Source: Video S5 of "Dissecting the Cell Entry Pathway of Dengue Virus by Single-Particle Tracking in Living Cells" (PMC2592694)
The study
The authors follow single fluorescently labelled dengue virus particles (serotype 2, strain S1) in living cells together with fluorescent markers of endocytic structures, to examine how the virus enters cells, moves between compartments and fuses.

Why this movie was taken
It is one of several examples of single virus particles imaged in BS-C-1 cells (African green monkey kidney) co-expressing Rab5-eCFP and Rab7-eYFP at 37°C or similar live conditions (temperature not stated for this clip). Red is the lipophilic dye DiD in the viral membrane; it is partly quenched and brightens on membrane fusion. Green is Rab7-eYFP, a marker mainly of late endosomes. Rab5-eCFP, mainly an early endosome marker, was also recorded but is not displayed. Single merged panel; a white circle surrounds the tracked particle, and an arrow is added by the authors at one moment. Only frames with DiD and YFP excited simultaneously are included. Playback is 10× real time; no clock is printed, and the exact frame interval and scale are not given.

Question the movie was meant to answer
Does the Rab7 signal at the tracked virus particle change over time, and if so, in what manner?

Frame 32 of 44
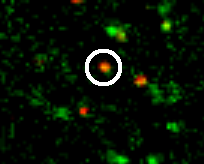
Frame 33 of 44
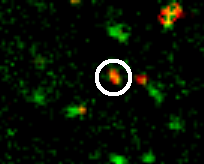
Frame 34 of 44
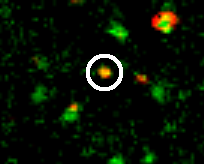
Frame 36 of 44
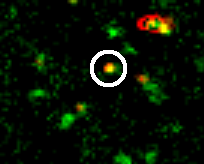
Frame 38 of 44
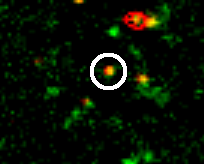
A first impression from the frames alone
Very bright DiD body appears in one frame at a Rab7-positive virus and later parts from it. Seen: at frame 32 there is a compact DiD and Rab7 spot; at 33 a saturated DiD body several times larger is there. A Rab7-positive DiD lobe resolves at one end by 35-38, and the two part at 40. Known: fusion dequenches DiD abruptly and dengue fusion is reported mostly in Rab7-positive endosomes. Inference: arrival of an aggregate or dye-loaded compartment fits the separate compact virus, but fusion of one of several viruses in a shared endosome followed by fission would also leave a bright Rab7-poor piece and a compact Rab7-positive piece. The holes are display overflow, so Rab7 inside is unreadable.

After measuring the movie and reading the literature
Bright dye body joins a virus, then leaves
In one event, a very bright dye-filled body appears between two frames beside a dim dengue particle in a Rab7-marked endosome, travels with it and moves off, leaving the dim particle undimmed; a visit by an already bright body is likelier than a virus fusing there, but the movie cannot settle it.

What cannot be tested comes first. Whether the flare in Video S5 arose from the dim virus or came to it would be decided by the full field at 2 Hz, unsaturated DiD, or neutralised pH. None is available here, and there is one event. The cause is therefore inferred.

The event itself is seen. At frame 32 a dim DiD spot sits in a Rab7-positive endosome with almost no DiD above it. One interval later, about 2 s by the recording scheme, a saturated body fills that space, centred about four native pixels from the virus and overlapping it and a second Rab7 patch. The virus resolves as a lobe; both travel left for three steps, about nine pixels, and are apart at frame 40. The first reader is corrected on two points: the body appears beside the virus rather than exactly on it, and the holes are overflow in red only, so Rab7 inside is readable and weak.

The main evidence is what is left behind. The virus carried 97 units of DiD before and 131-200 afterwards. Even clipped, the body exceeds the whole starting spot at least 7.6-fold. A hidden companion that fused would have been nearly invisible first and then brightened beyond the five-fold example in the paper. An already bright body needs no such assumption, and bright bystanders occur in 2 of 5 other movies.

Several measurements go the other way. Arrival from outside the crop needed about eight pixels in one interval. The tracked virus exceeded that in 2 of 43 intervals and a body in S4 moved comparably, but this body's core never steps more than about five later. The spot ended twice as bright, so dye exchange or focus change is possible. Its Rab7 dipped to 62-71 for two frames while the body kept a Rab7 patch, as division of shared membrane might give. The one usable marked fusion, in S3, also rises within a second, spreads and shows a hole, so these features do not discriminate.

Linked travel meets the paper's own colocalisation rule, so a physical link is likely; membrane merger is untested. I put lateral arrival at 0.65, arrival into focus at 0.17 and fusion then fission at 0.15.

The source text, legends and Figures 3 and 4 do not mention the bystander. Long-lived bright puncta after flavivirus-like particle fusion are reported, as are transient late-endosome contacts (abstracts). What remains new is a single undescribed instance.

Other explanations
1. Fusion of one virus in a shared endosome, then fission: about 0.15. FOR: the one usable marked fusion (S3) rises within about 1 s (40,569 to 76,379 to 87,558), triples its area above half scale and shows an overflow hole, so speed, size and holes do not exclude it; the pair co-travels; Rab7 ends on both pieces. AGAINST: the survivor is undimmed, so the fused virus would have been almost invisible beforehand and yet reached at least 7.6x the whole starting spot, while the cited example rises five-fold (five-fold is a selection minimum, not a ceiling); offset of about 4 px.

2. Arrival along the optical axis into focus: about 0.17. FOR: single plane; the compact spot rises from 9 to 97 units over frames 11-32 and keeps rising; S4's lost body may have left focus. AGAINST: rows 0-5 show no halo in frames 29-32 (1-9 units); virus A shows no field-wide refocus (180-350).

3. Display or splice artefact: about 0.03. The body persists for 12 of 12 frames from 33 to 44 and moves smoothly. The holes alone are artefact.

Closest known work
Nearest opened: PMC2592694 (source): same cells and dye; DiD jumps in Rab7-positive endosomes, endosome merging, and splitting of a Rab5 endosome. Left as new: only one undescribed instance of a bright DiD body joining and leaving an undimmed, Rab7-positive virus.
PMC3764215 (opened, passages): flavivirus-like particles whose R18 signal jumps and stays a bright punctum about 250 s, so earlier fusion can leave a long-lived bright body; different dye and particle, no parting from a second virus in the passages read.
PMC3974867 (opened, passages): influenza DiD lipid-mixing jumps, with a second label to correct focus changes; not this event.
PMC8186482, PMC5026700 (abstract openings only): kiss-and-run of late endosomes and lysosomes; no virus.
PMC2951369 (abstract opening only): dengue fuses in late endosomes.

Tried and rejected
Decoding overflowed red pixels: ambiguous, kept only as an inferred bound.
Speed, footprint and holes as fusion tests: rejected, since the S3 fusion shows all three.
First post-parting track of the spot jumped to the body; redone in a check.
Bleed-through as the source of green in the body: rejected.
S2's marked fusion as a control: rise by the clip end too small in this display to use, leaving one positive control.
Literature searches on aggregates and multi-virus endosomes: no matching report among the results shown.

